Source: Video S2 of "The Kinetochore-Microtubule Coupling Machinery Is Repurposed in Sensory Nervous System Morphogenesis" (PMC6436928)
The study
The authors work on C. elegans embryos and ask whether the KMN network, the protein machine that couples kinetochores to spindle microtubules in dividing cells, has any role in developing sensory neurons that have stopped dividing. They remove its components from these neurons with a GFP degrader and examine the neurons and their microtubules.

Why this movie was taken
It is part of the description of the microtubule cytoskeleton in the amphid bundle, a cluster of 12 head sensory neurons on each side of the embryo that together extend dendrites toward the embryo anterior during early elongation. The dyf-7 promoter drives EBP-2 (worm EB1, a microtubule plus end-tracking protein) fused to mNeonGreen in most head sensory neurons. No degradation is mentioned for this movie. Single greyscale panel; bright signal is EBP-2::mNeonGreen. Spinning-disk confocal; each frame is a projection of 5 planes 0.75 µm apart, taken every 0.8 s, for about 30 s. Clock in min:s. Scale bar 2.5 µm. Image enlarged twofold. Orientation is not labelled.

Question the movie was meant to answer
Where is EB1 in the amphid bundle, and does its signal move over time, and if so in which direction?

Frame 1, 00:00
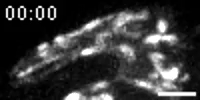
The amphid sensory neurons have stopped dividing and are building dendrites, each packed with microtubules that support its shape and carry cargo. In other work, the dendrite tips are held together and attached to surrounding tissue, partly through DYF-7, so the dendrites lengthen as tips and cell bodies move apart. EBP-2 binds the freshly polymerised cap of a growing microtubule and leaves as that lattice matures, so a moving EBP-2 spot, or comet, reports the direction of plus-end growth. In mature worm sensory dendrites most plus ends point toward the cell body; whether that already holds here is what the movie can test. With no degradation mentioned, this is presumably the unperturbed arrangement.

The neurons already run together as a tapering bundle roughly 9–10 µm long, with EBP-2 in thin tracks along its length and in brighter patches on them. The narrow end is probably where the dendrite tips gather, and the broader region where cell bodies begin, though orientation is unmarked. The patches may be clustered growing ends, or overlapping neurites summed in projection. The very bright accumulations beyond the broad end and below the bundle probably belong to other expressing cells or cell bodies. One frame cannot reveal growth or its direction.

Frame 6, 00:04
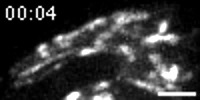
Some microtubules in the bundle are growing toward its broad end, where the cell bodies probably lie. The clearest evidence is a small EBP-2 spot on the faint lowest strand, which runs just beneath the brighter main lower track: it becomes distinct at about 2 s and then advances steadily toward the broad end, covering roughly 0.7 µm in its last 1.6 s, or 0.4–0.5 µm/s. That suits a polymerising plus end, with EBP-2 continually exchanging onto new lattice at its cap. On the upper track, the bright patch nearest the broad end also shifts that way by about half a micron. It may be several overlapping comets, so its slower drift is not a reliable growth rate.

If the narrow end holds the dendrite tips, these microtubules have their minus ends distal, matching the mature arrangement, though two signals cannot establish bundle-wide polarity. Other accumulations, including the bright lower patch and those beside the narrow end, stay in place, so they are not single travelling comets; local clusters where growing ends keep turning over remain possible.

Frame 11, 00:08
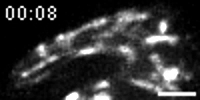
Microtubule growth toward the presumed cell bodies continues. The EBP-2 comet on the faint lowest strand advances roughly 1.2 µm in about 2.4 s, again near 0.5 µm/s, so this plus end has kept polymerising without an obvious pause. It then meets the bright lower patch at about 7 s and can no longer be separated from it. The patch lengthens on the side the comet came from, more likely by adding the arriving signal than by growing toward the tips. Arriving ends may therefore feed some of the stable accumulations, although overlap in projection could look the same.

On the neighbouring main lower track, EBP-2 brightens into a compact spot at the tip end at about 5 s and extends slightly toward the broad end; by 8 s that track resolves into several spots. A weak streak also appears near the tip end of the lowest strand, behind the first comet. Fresh growth may be starting near the dendrite tips on both strands, but nucleation, rescue and entry into focus cannot be distinguished. Upper-track spots suggest the same direction less clearly, while that track's second patch from the tips barely moves. I see no convincing comet moving toward the narrow end.

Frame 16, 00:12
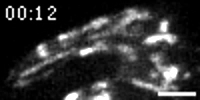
At least two successive plus ends polymerise toward the presumed cell bodies along the main lower track. A leading EBP-2 spot and a brighter one about 0.8 µm behind it advance together, each covering roughly 1 µm in 3 s, or 0.3–0.4 µm/s. That is a little slower than the earlier comet. Their similar pace suggests separate microtubules with the same polarity. They are already 1–2 µm from the tip end when they separate, so the loading seen at the tip at 5–7 s cannot be traced directly into them.

On the lowest strand, a second, weaker comet follows the path of the first, advancing by roughly 0.9 µm in 4 s. Two neighbouring strands are therefore growing in the same direction at once.

The trailing comet on the main track dims after about 10 s and the leader becomes faint as it nears the lower patch. Loss of the growing cap through pausing or catastrophe could do this, as could leaving the focal slab. The track near the tips also becomes dimmer and more even, so EBP-2 loading there appears episodic.

The lower patch has lost its tip-side extension, consistent with the earlier comet having merged with it, yet no comet clearly leaves. I still see no convincing growth toward the narrow end.

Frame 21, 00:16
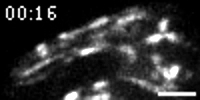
The bundle's microtubules keep growing mainly toward the presumed cell bodies. The second comet on the lowest strand, weaker than the first, advances in small, consistent steps to just short of the bright lower patch. It covers roughly 1.5 µm in 4 s, about 0.4 µm/s, matching the earlier comets. A second plus end on the same path and in the same direction suggests that this strand's polarity is consistent, not a single chance event.

On the main lower track, EBP-2 fades near the patch by about 13–14 s, then brightens again as a streak closer to the tips by 16 s. This fits another round of growth from the tip side, but individual ends cannot be resolved.

The lower patch elongates toward the broad end, perhaps as plus ends arrive and continue through it, although none clearly separates. The upper track's second patch stays almost in place while faint signal reaches along the neurite from it, so it could be a site where growth restarts. No convincing comet heads toward the tips.

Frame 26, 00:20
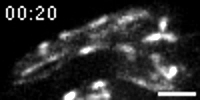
Plus ends in the bundle are still polymerising toward the presumed cell bodies, and the lowest strand's second comet now ends its run. It advances again at roughly 0.4 µm/s, meets the tip side of the bright lower patch at about 17 s, and is no longer separate by 18 s. Both comets traced along this strand to the patch have now disappeared there. Microtubules may stop growing at this site, or simply enter overlapping signal. Two fainter EBP-2 spots already follow on the same strand, so it keeps receiving new growing ends from the tip side.

On the main lower track, the renewed round of growth partly resolves into a spot that covers about 1 µm in 3 s, or 0.3 µm/s. Behind it, EBP-2 briefly concentrates near the tips at 19 s and edges toward the broad end, perhaps as another growth start.

The lower patch's earlier elongation toward the broad end was not sustained, which weakens the idea that ends were passing through it. The upper track's second patch has crept only about 0.4 µm toward the broad end since the start, roughly 0.02 µm/s. That is far slower than any comet, so it is not a single growing end. No convincing comet heads toward the tips.

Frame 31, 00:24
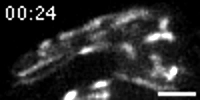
Plus ends continue to start near the presumed dendrite tips and grow toward the presumed cell bodies. On the main lower track, the previous comet advances a little further, then blends into an even streak by about 21 s. EBP-2 next gathers into a compact spot at the track's extreme tip end at 22–23 s, and by 24 s this stretches toward the broad end. This repeated loading at one place favours a tip-side site of nucleation or rescue over chance entry into focus, though it does not prove it.

On the lowest strand, two weak spots about 0.8–1 µm apart move the same way at 0.2–0.3 µm/s until about 23 s, then fade into the strand before reaching the lower patch. Unlike the strand's earlier comets, these ends seem to stop growing on the way, or leave focus. The lower patch is slightly drawn out on its tip side by 24 s, perhaps from an arriving end.

The patch of the upper track closest to the tips stays largely anchored, extending slightly toward the broad end. The second patch has dimmed by more than the general loss of signal, so it probably holds fewer growing ends; its tip-side edge shifts by only about 0.2 µm, too little to show a direction of growth.

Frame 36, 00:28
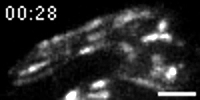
Microtubules keep starting near the presumed dendrite tips and growing toward the presumed cell bodies, now on two neighbouring strands at nearly the same time. On the main lower track, EBP-2 concentrates repeatedly at the tip end until about 26 s; a bright streak then moves off, its front advancing at roughly 0.4 µm/s. On the lowest strand, a weak spot near the tips at 24 s becomes a streak whose front covers about 1.5 µm by 28 s, or 0.5 µm/s, the clearest sign that this strand also starts growth distally. The lower patch stays put.

On the upper track, the second patch creeps about 0.5 µm tipward, its leading edge entering the gap beside the anchored patch closest to the tips. The anchored patch does not move tipward with it, so drift of the whole tissue cannot explain the shift. At about 0.15 µm/s it is slower than the comets, and signal still spreads from it toward the broad end. Perhaps a growth-initiating site is itself moving, or microtubules are sliding; slow plus-end growth toward the tips remains possible.

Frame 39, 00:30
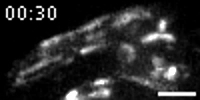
Plus ends on both tip-side strands are still polymerising toward the presumed cell bodies. On the main lower track, the streak's front covers about 0.8 µm in 2.4 s, or 0.3–0.4 µm/s, while its brightest part dims and spreads. On the lowest strand, a weak EBP-2 spot emerges ahead of the fading streak and runs to just short of the bright lower patch, averaging roughly 0.5–0.6 µm/s. It is probably the same growth event, now a resolvable comet. Behind it, EBP-2 briefly concentrates at the strand's tip end at 29 s, perhaps another start.

On the upper track, the second patch stops creeping tipward and the gap beside the anchored patch partly fills. That weakens sustained tipward growth as an explanation for the creep, without excluding sliding.

Across 30 s, EBP-2 forms persistent patches plus comets moving overwhelmingly from tips to cell bodies. If the narrow end is distal, these dendrites are already mainly minus-end-out; the upper track remains less certain.

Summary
Amphid sensory neurons build dendrites around microtubules. EBP-2 marks their growing plus ends, binding fresh lattice at the cap and leaving as it matures. From 00:00 the bundle has EBP-2 along several tracks and in brighter patches. On the faint lowest strand, one comet advances toward the broad end, where the cell bodies probably lie, at about 0.5 µm/s and merges with the bright lower patch by 00:08. EBP-2 loads at the tip end of the neighbouring main lower track at 00:05–00:07, and two comets run along that track from 00:08, though they cannot be traced back to that loading. A second comet on the lowest strand, traced from about 00:06, reaches the lower patch at 00:17–00:18, and two weaker ones follow and fade by 00:23. EBP-2 loads again at the main track's tip end at 00:22–00:26, and streaks leave along both lower strands until 00:30. Growth is thus episodic and one-way on these two strands at 0.2–0.6 µm/s, while several patches persist. These dendrites probably already have mainly minus-end-out microtubules, as mature worm sensory dendrites do, though the upper track is less certain.

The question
EB1 lies along the neurites of the bundle, in faint tracks, persistent bright patches and small moving comets. Its signal does move: the traceable comets on the two lower strands all run from the narrow end toward the broad end, most clearly at 00:02–00:07, 00:08–00:18 and 00:24–00:30, and no path in the opposite direction stands out there. The upper track shows no net direction: its patches drift slowly, and one crept tipward at 00:24–00:28. Orientation is unmarked here, but in the companion control movie of a bundle with the same shape the narrow end is the advancing dendrite tip and the broad end holds the cell bodies, so "from tips to cell bodies" is well supported. It also agrees with later work, in which all EBP-2 puncta in larval ASER dendrites moved toward the cell body (PMC11238089). Overlapping neurites in projection still prevent assigning polarity to each of the 12 neurons.

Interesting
1. Growth restarts repeatedly at the presumed tips (about 00:05, 00:19 and 00:22–00:26 on the main lower track; 00:24 and 00:29 on the lowest strand). A distal organizing site could nucleate or rescue microtubules there. Later work describes a microtubule organizing center at the amphid ciliary base and attributes EBP-2 movement in developing dendrites mainly to nucleation from it (PMC11238089). Confidence for this movie is moderate, since it has no marker for such a site and entry into focus could contribute. Co-imaging γ-tubulin and a dendrite-tip marker, then depleting γ-tubulin in these neurons, would test it.

2. Two comets on the lowest strand disappear at the lower patch (by 00:08 and 00:18), and none clearly leaves. The patch could be a zone where growth pauses or ends, or simply overlapping neurites; it is also near the top of the display range for most of the movie, which could hide a comet crossing it. Its persistence is clear; its function is a guess. Labelling single neurons, making kymographs and measuring EBP-2 recovery after bleaching would separate these.

3. The upper track's second patch drifts about 0.4–0.5 µm toward the broad end over the first 22 s, then returns tipward at about 0.15 µm/s and stops, while the patch beside it does not move tipward. Microtubule sliding, a moving initiation site or slow opposite growth could explain this; drift of the whole tissue does not. Confidence is low, from one event. Photoconverted tubulin marks would reveal sliding; single-neuron EBP-2 imaging would test for opposite growth.

